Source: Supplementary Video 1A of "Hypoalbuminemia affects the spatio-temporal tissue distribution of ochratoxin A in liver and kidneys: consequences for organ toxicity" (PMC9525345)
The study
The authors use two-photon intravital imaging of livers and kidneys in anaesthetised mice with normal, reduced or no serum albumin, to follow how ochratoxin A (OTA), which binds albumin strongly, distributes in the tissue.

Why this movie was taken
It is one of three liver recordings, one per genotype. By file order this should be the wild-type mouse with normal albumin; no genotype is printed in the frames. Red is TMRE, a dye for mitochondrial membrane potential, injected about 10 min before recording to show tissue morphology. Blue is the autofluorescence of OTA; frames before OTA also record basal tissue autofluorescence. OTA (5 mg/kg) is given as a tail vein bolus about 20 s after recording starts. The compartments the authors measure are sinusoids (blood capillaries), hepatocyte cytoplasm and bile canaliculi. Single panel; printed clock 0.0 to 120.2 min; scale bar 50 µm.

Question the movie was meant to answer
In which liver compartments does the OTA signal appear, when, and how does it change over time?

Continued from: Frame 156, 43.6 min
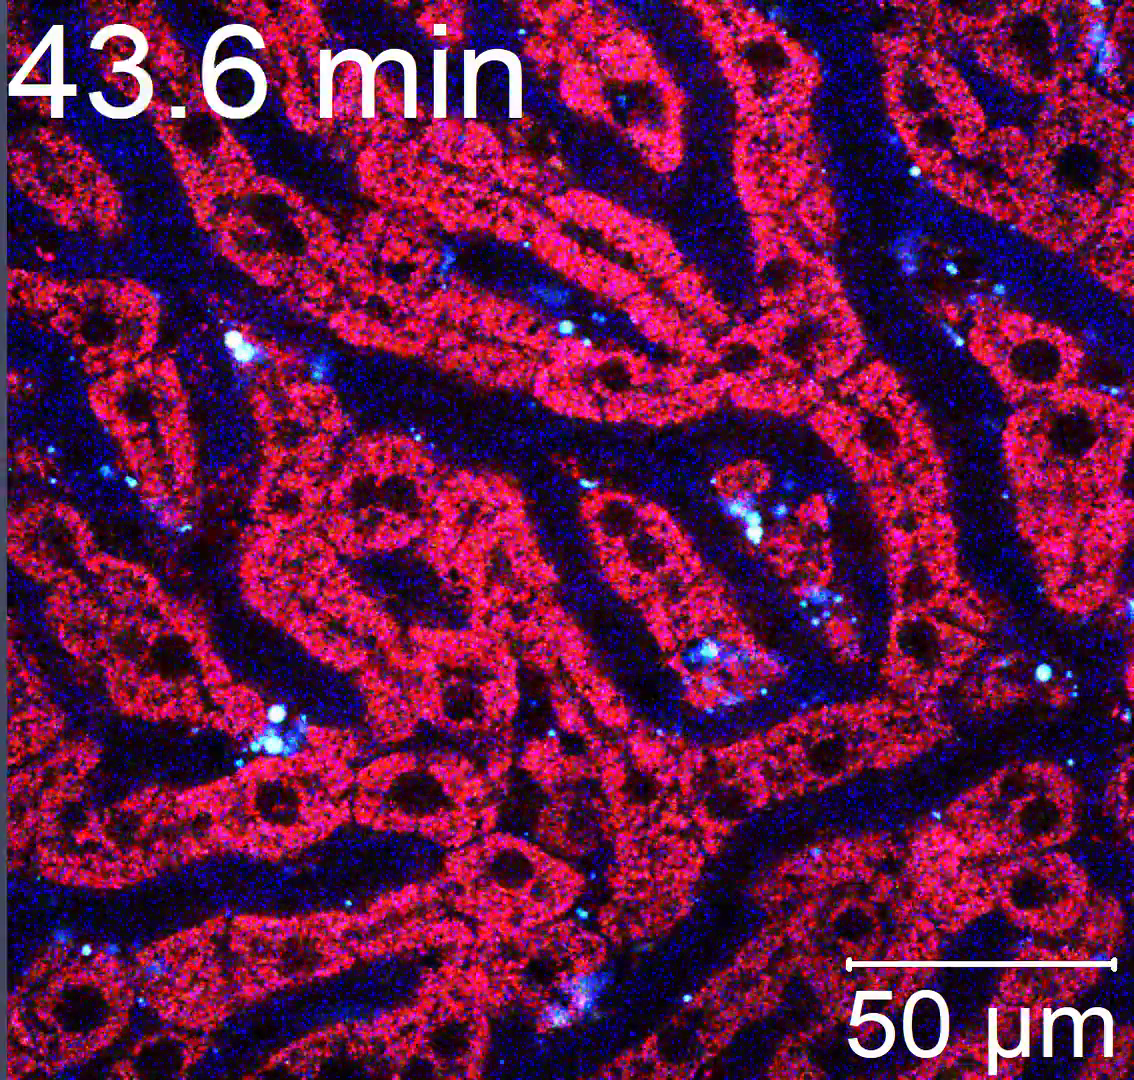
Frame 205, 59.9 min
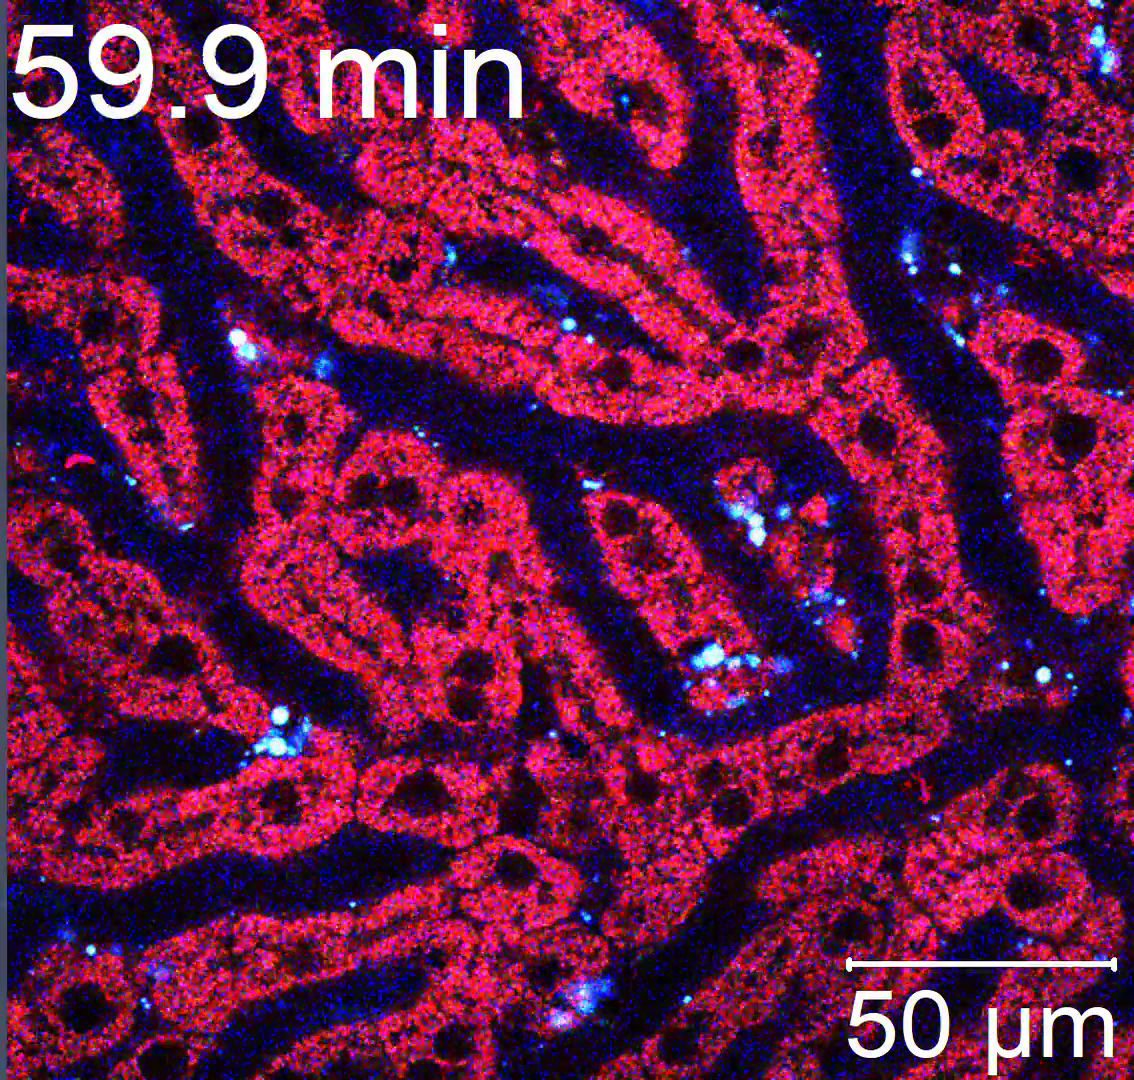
OTA is still in the circulation an hour after the bolus, and its plasma pool drains slowly. From 43.6 to 59.9 min the sinusoidal signal above baseline falls by roughly a seventh, part of it perhaps a small change of plane. Basal hepatocyte signal in the same channel does not fall, so bleaching is a poor explanation and slow loss from an albumin-bound pool a better one.

The hepatocytes show no distinct OTA gain and their nuclei stay dark. The TMRE-poor midlines of several plates are well resolved, probably including canaliculi, and still do not light up, so concentrated biliary OTA remains unseen.

Granular TMRE persists, so the mitochondria remain polarised. A short, curved TMRE-bright body is crawling through one sinusoid: from about 55 min it can be followed in successive frames 20 s apart, changing shape and advancing at a few micrometres per minute. That is far too slow for blood flow. It is probably a leukocyte patrolling along the wall; slow intravascular crawling is known for NKT cells in liver sinusoids (PMC7527534). Its motion says nothing about perfusion or about a reaction to OTA. The second nucleus revealed in a hepatocyte below the ringed sinusoid and the sharper droplet clusters reflect focus, not cell division or toxin uptake.

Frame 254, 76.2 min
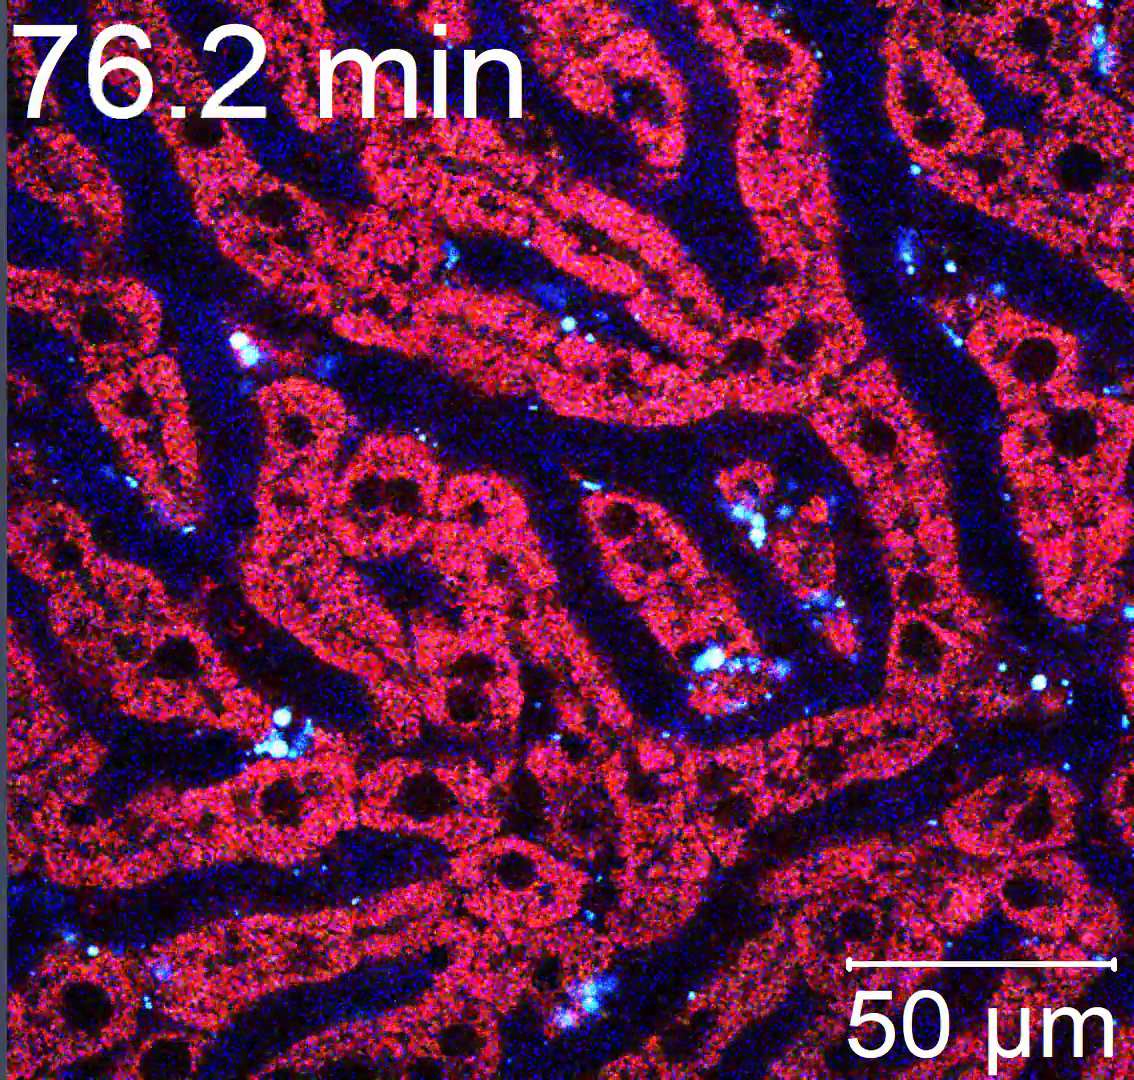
OTA is still circulating at 76.2 min, and its distribution has barely changed in sixteen minutes. The sinusoids keep a faint, diffuse OTA signal with no net fall beyond the flicker between frames, so the plasma pool has nearly levelled off, as expected if albumin holds most of it. Hepatocyte cytoplasm gains no distinct OTA, nuclei stay dark, and the plate midlines, probably including canaliculi, do not light up. Any uptake is therefore either small or passed on without visible build-up in cells or bile.

Mitochondria keep granular TMRE, so hepatocytes show no sign of depolarisation over an hour after exposure. The unassigned third channel goes on rising in their cytoplasm while plasma OTA does not, so it is not simply following the toxin in blood. The crawling TMRE-bright body leaves view shortly after 62 min. Around 67 to 68.5 min small TMRE-bright specks and a crescent appear in other sinusoids, most for a single frame and the crescent for about three. The brief ones may be passing blood cells, the crescent a leukocyte that pauses. The droplet clusters hold their places along the sinusoids, as resident cells would. The ringed sinusoid's smaller profile at 76.2 min accompanies altered nuclear outlines, so it reflects a focal shift rather than constriction.

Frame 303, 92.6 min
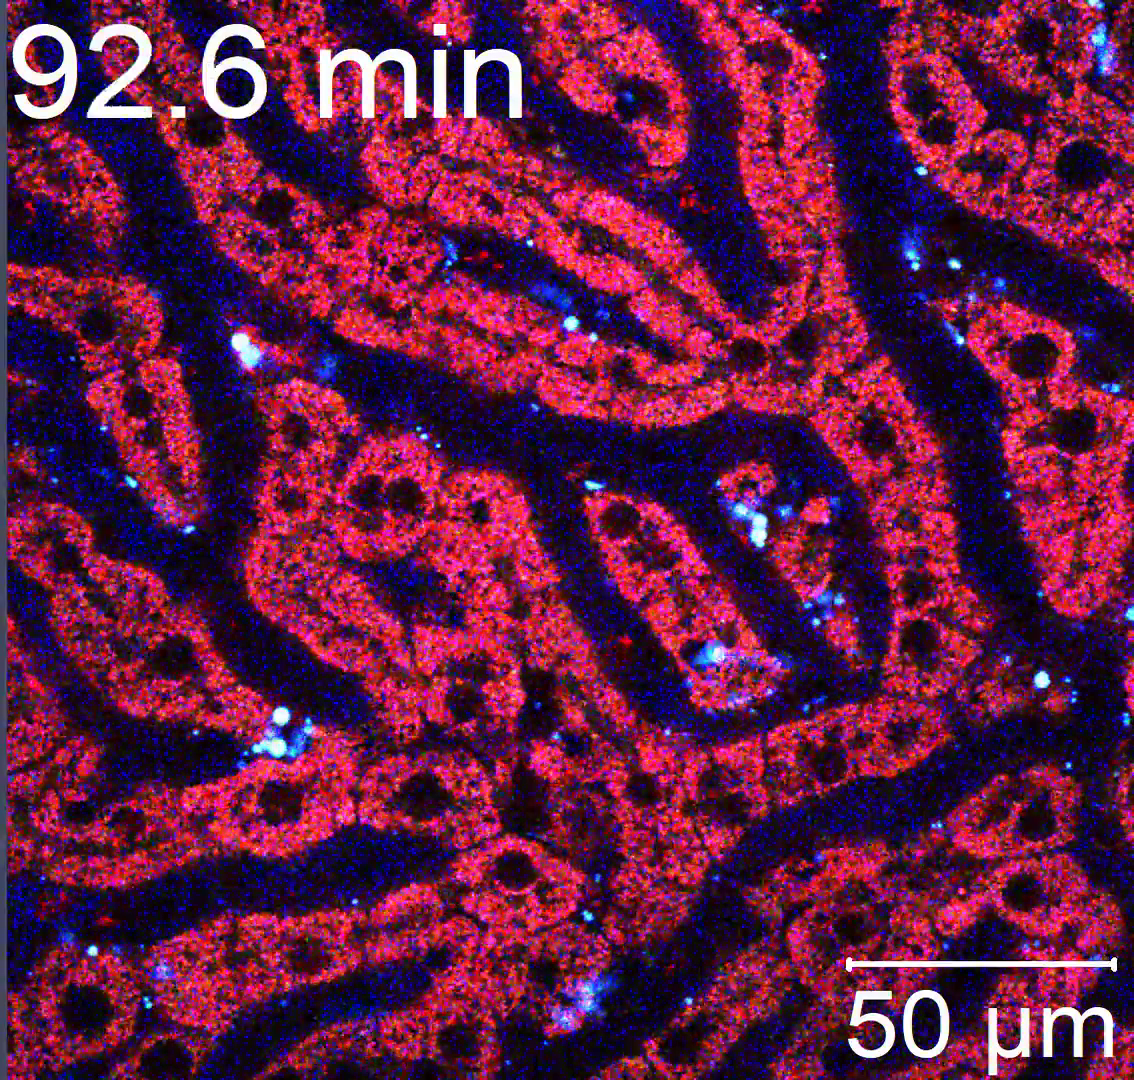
OTA remains in circulation at 92.6 min, and the liver still shows no clear redistribution. The sinusoids keep a diffuse OTA signal that drifts down only slightly from 76.2 min, by roughly a tenth of its height above baseline. This continues to fit slow turnover of an albumin-bound pool. Hepatocyte cytoplasm shows no OTA gain and nuclei stay dark. Cell borders and plate midlines sharpen around 87 to 90 min without lighting up, so a visible build-up in canaliculi is still missing even when these borders are in focus.

Granular TMRE persists, so the hepatocytes' mitochondria remain polarised, and the unassigned third channel keeps climbing in their cytoplasm. A compact TMRE-bright body stays at one sinusoidal junction for at least four minutes, from about 86 to 90 min, changing shape but ending only a few micrometres from where it began, and it is gone from that place by 92.6 min. A cell that holds its place this long is not carried by blood; it is probably a leukocyte arrested or probing at the wall. Small streaks appear in other sinusoids, too briefly to tell passing cells from crawling ones. The droplet clusters keep their positions, with no sustained gain that would suggest toxin uptake.

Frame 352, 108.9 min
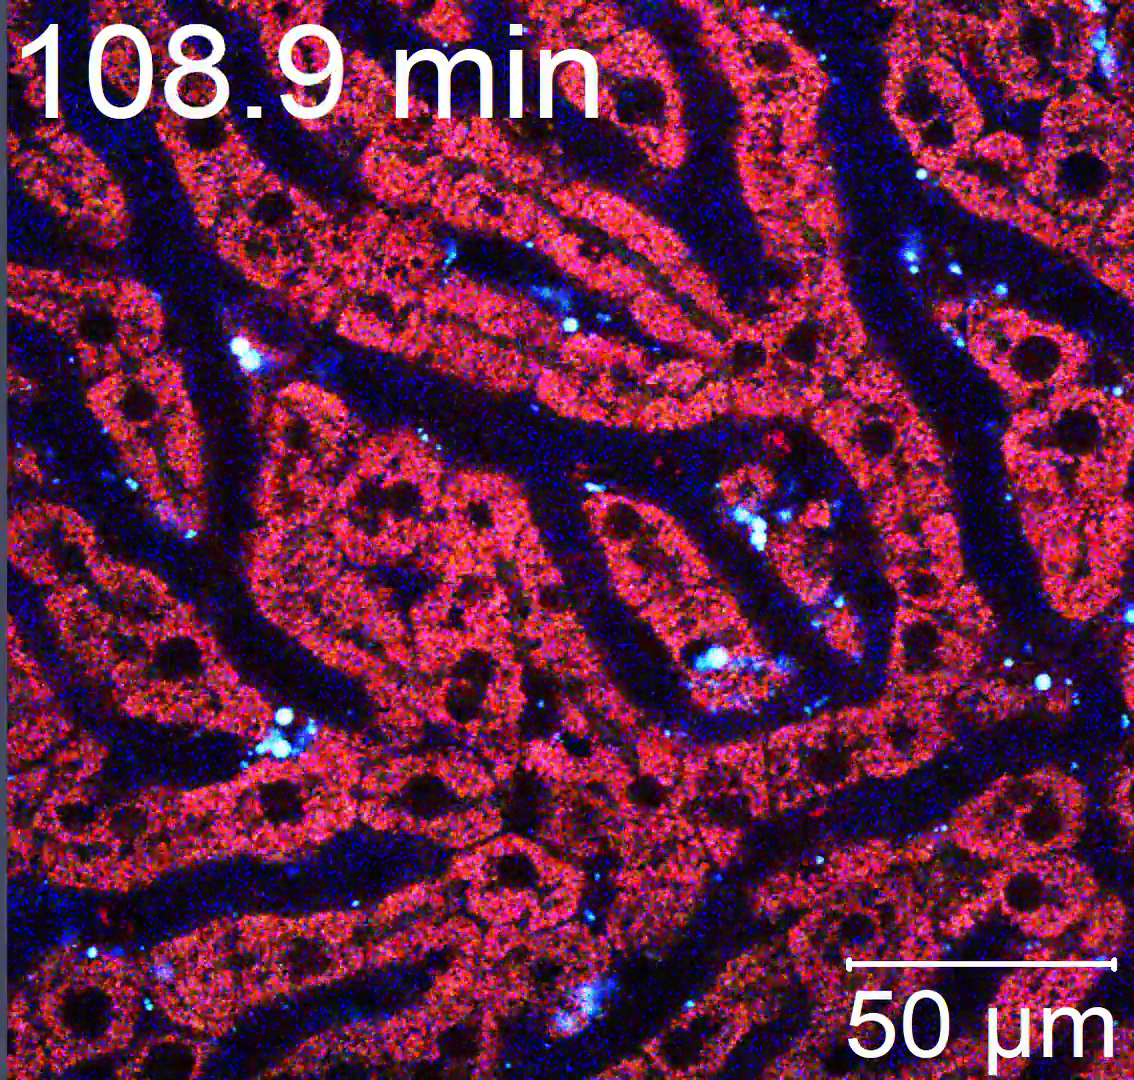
OTA is still mostly in the blood at 108.9 min, and any further draining is slow. The sinusoids look marginally dimmer than at 92.6 min, but the difference is hardly larger than the flicker between frames, as albumin binding would predict. Hepatocytes gain no distinct OTA, their nuclei stay dark, and the resolved plate midlines, probably canaliculi, stay unlit. Uptake and secretion are therefore either small or balanced enough to leave no visible pool.

Mitochondria keep granular TMRE, only slightly dimmer than before, so the hepatocytes remain polarised. A TMRE-bright, ring-like body about 6 µm across, with a dark centre like a nucleus, enters a sinusoidal bend at 97.9 min, shifts by several micrometres within about two minutes and then stays there to 108.9 min, fading but not vanishing at 106.2 min. Its arrival and arrest fit a leukocyte that crawled in and lingered better than a resident Kupffer cell coming in and out of focus. The ringed sinusoid shrinks, reopens and shrinks again from 103.6 to 108.9 min as nearby nuclei change, which points to tissue movement, not constriction.

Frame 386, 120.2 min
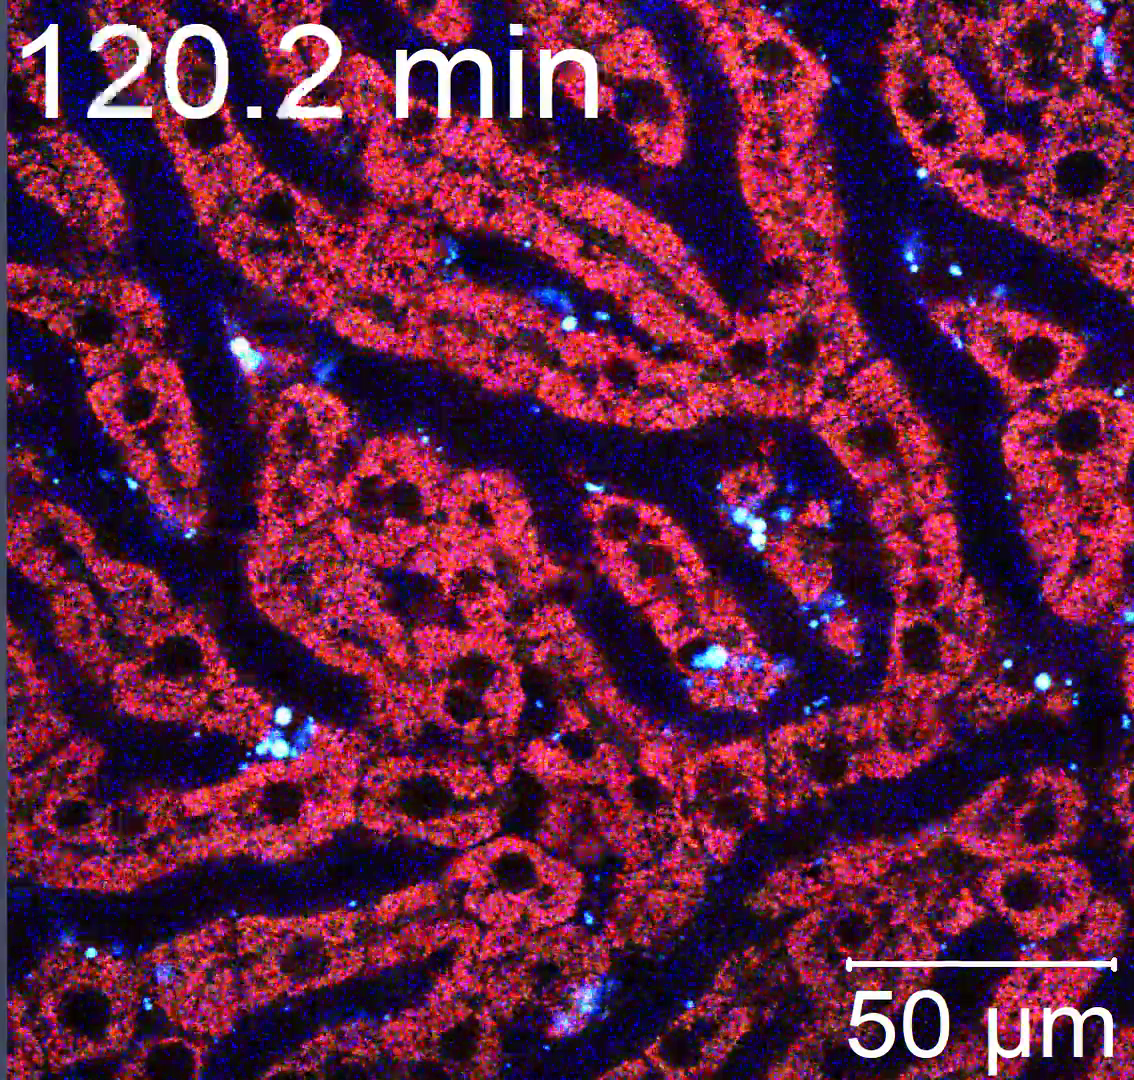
OTA is still circulating two hours after the bolus, and the liver ends the recording without a clear second compartment for it. The sinusoids keep a diffuse OTA signal that does not change measurably from 108.9 to 120.2 min. Above the nearly empty state before injection, it remains at more than half its 4.9 min level on the display scale. Albumin binding probably sustains this pool, but the low-albumin and albumin-free mice are needed to test that. Hepatocytes show no OTA gain above their basal signal, nuclei stay dark, and the plate midlines remain unlit, so slow uptake and dilute biliary export are unproven rather than excluded.

Granular TMRE persists, only about 5% below its starting level, giving no sign of widespread mitochondrial depolarisation within two hours. By contrast, the unassigned third channel has about tripled in the cytoplasm since the start; altered metabolic autofluorescence or a change in the dye are possible sources. The ring-like TMRE-bright body at the sinusoidal bend is last clear at about 111 min, and only a small speck remains there at 120.2 min, so it left or moved out of focus. The ringed sinusoid widens, then shrinks, as nuclear profiles shift, which favours tissue movement over vessel closure.

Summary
Plasma perfuses the sinusoids beside hepatocyte plates, where OTA can enter cells and potentially bile. Before the bolus (0.0 min), the sinusoids were nearly empty of signal, and hepatocytes held granular TMRE, indicating polarised mitochondria. OTA entered some sinusoids by 0.4 min and spread through the network by 0.5–0.6 min. It then stayed predominantly in blood. Above baseline, the sinusoidal signal fell by about a sixth from 4.9 to 21.2 min, then more slowly, and was still more than half its 4.9 min level at 120.2 min (display scale). Basal hepatocyte signal in the same channel stayed level, so depth or bleaching is unlikely to explain the fall. An early phase of spread into tissues followed by slow drainage of albumin-bound toxin fits best.

Hepatocyte cytoplasm gained no convincing OTA signal, nuclei stayed dark, and no canaliculi visibly filled. Strong albumin binding probably limits the free toxin available to uptake carriers, but this movie alone cannot test that. TMRE stayed granular and fell only about 5%, with no sign of widespread mitochondrial depolarisation. Changing nuclear profiles and sinusoid calibre mostly reflected tissue movement.

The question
This movie answers the question for blood and sets limits for cells and bile. OTA clearly appears in sinusoids: 0.0–0.3 min gives the empty baseline, 0.4–0.6 min shows arrival, and 4.9–120.2 min shows persistence with a slow decline.

Hepatocytes show no definite OTA gain, and plate midlines probably containing canaliculi stay unlit, even when sharp around 87–90 min. In the third liver recording, by file order the albumin-free mouse, plasma signal is weak and nearly gone by about 3 min, hepatocyte signal rises by roughly a tenth, and bright lines like canaliculi appear between cells by about 10 min. Filled canaliculi would therefore probably have been visible here. Earlier work at twice the dose in mice also found a sinusoidal plateau and only a very weak hepatocyte gain, but a transient canalicular signal (PMC8166722), so dilute secretion is not excluded. The basal cytoplasmic signal limits sensitivity, and OTA fluoresces more strongly on albumin (PMC6162703), so signal is not concentration. The comparison rests on one recording per presumed genotype.

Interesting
First, an unassigned third detection channel about triples in hepatocyte cytoplasm, almost linearly with time. It hardly changes over the rapid scans of the first minute, which argues against a simple effect of laser dose, and it rises in all three liver recordings whether or not OTA visibly enters the cells. Altered metabolic autofluorescence, dye redistribution or a TMRE product could contribute. Confidence in the rise is high, in its cause low; recordings without OTA or TMRE and spectral or lifetime imaging would separate these.

Second, TMRE-bright bodies crawl or lodge in the sinusoids. One advanced at a few micrometres per minute from about 55 to 62 min, one held its place from about 86 to 90 min, and a ring-like one settled at a bend from 97.9 to about 111 min. They are probably patrolling or arrested leukocytes. Whether OTA or the surgery affects them is unknown; leukocyte markers and vehicle controls would test this.

Third, the droplet clusters near sinusoids persist for two hours and emit in more than one detection band. Stellate-cell vitamin A was my first reading, but retinoid fades readily under illumination, so lipofuscin or Kupffer-cell lysosomes deserve equal weight. Their presence before OTA is certain; their identity is not. Emission spectra, fluorescence lifetime and stellate or Kupffer reporters would separate them.

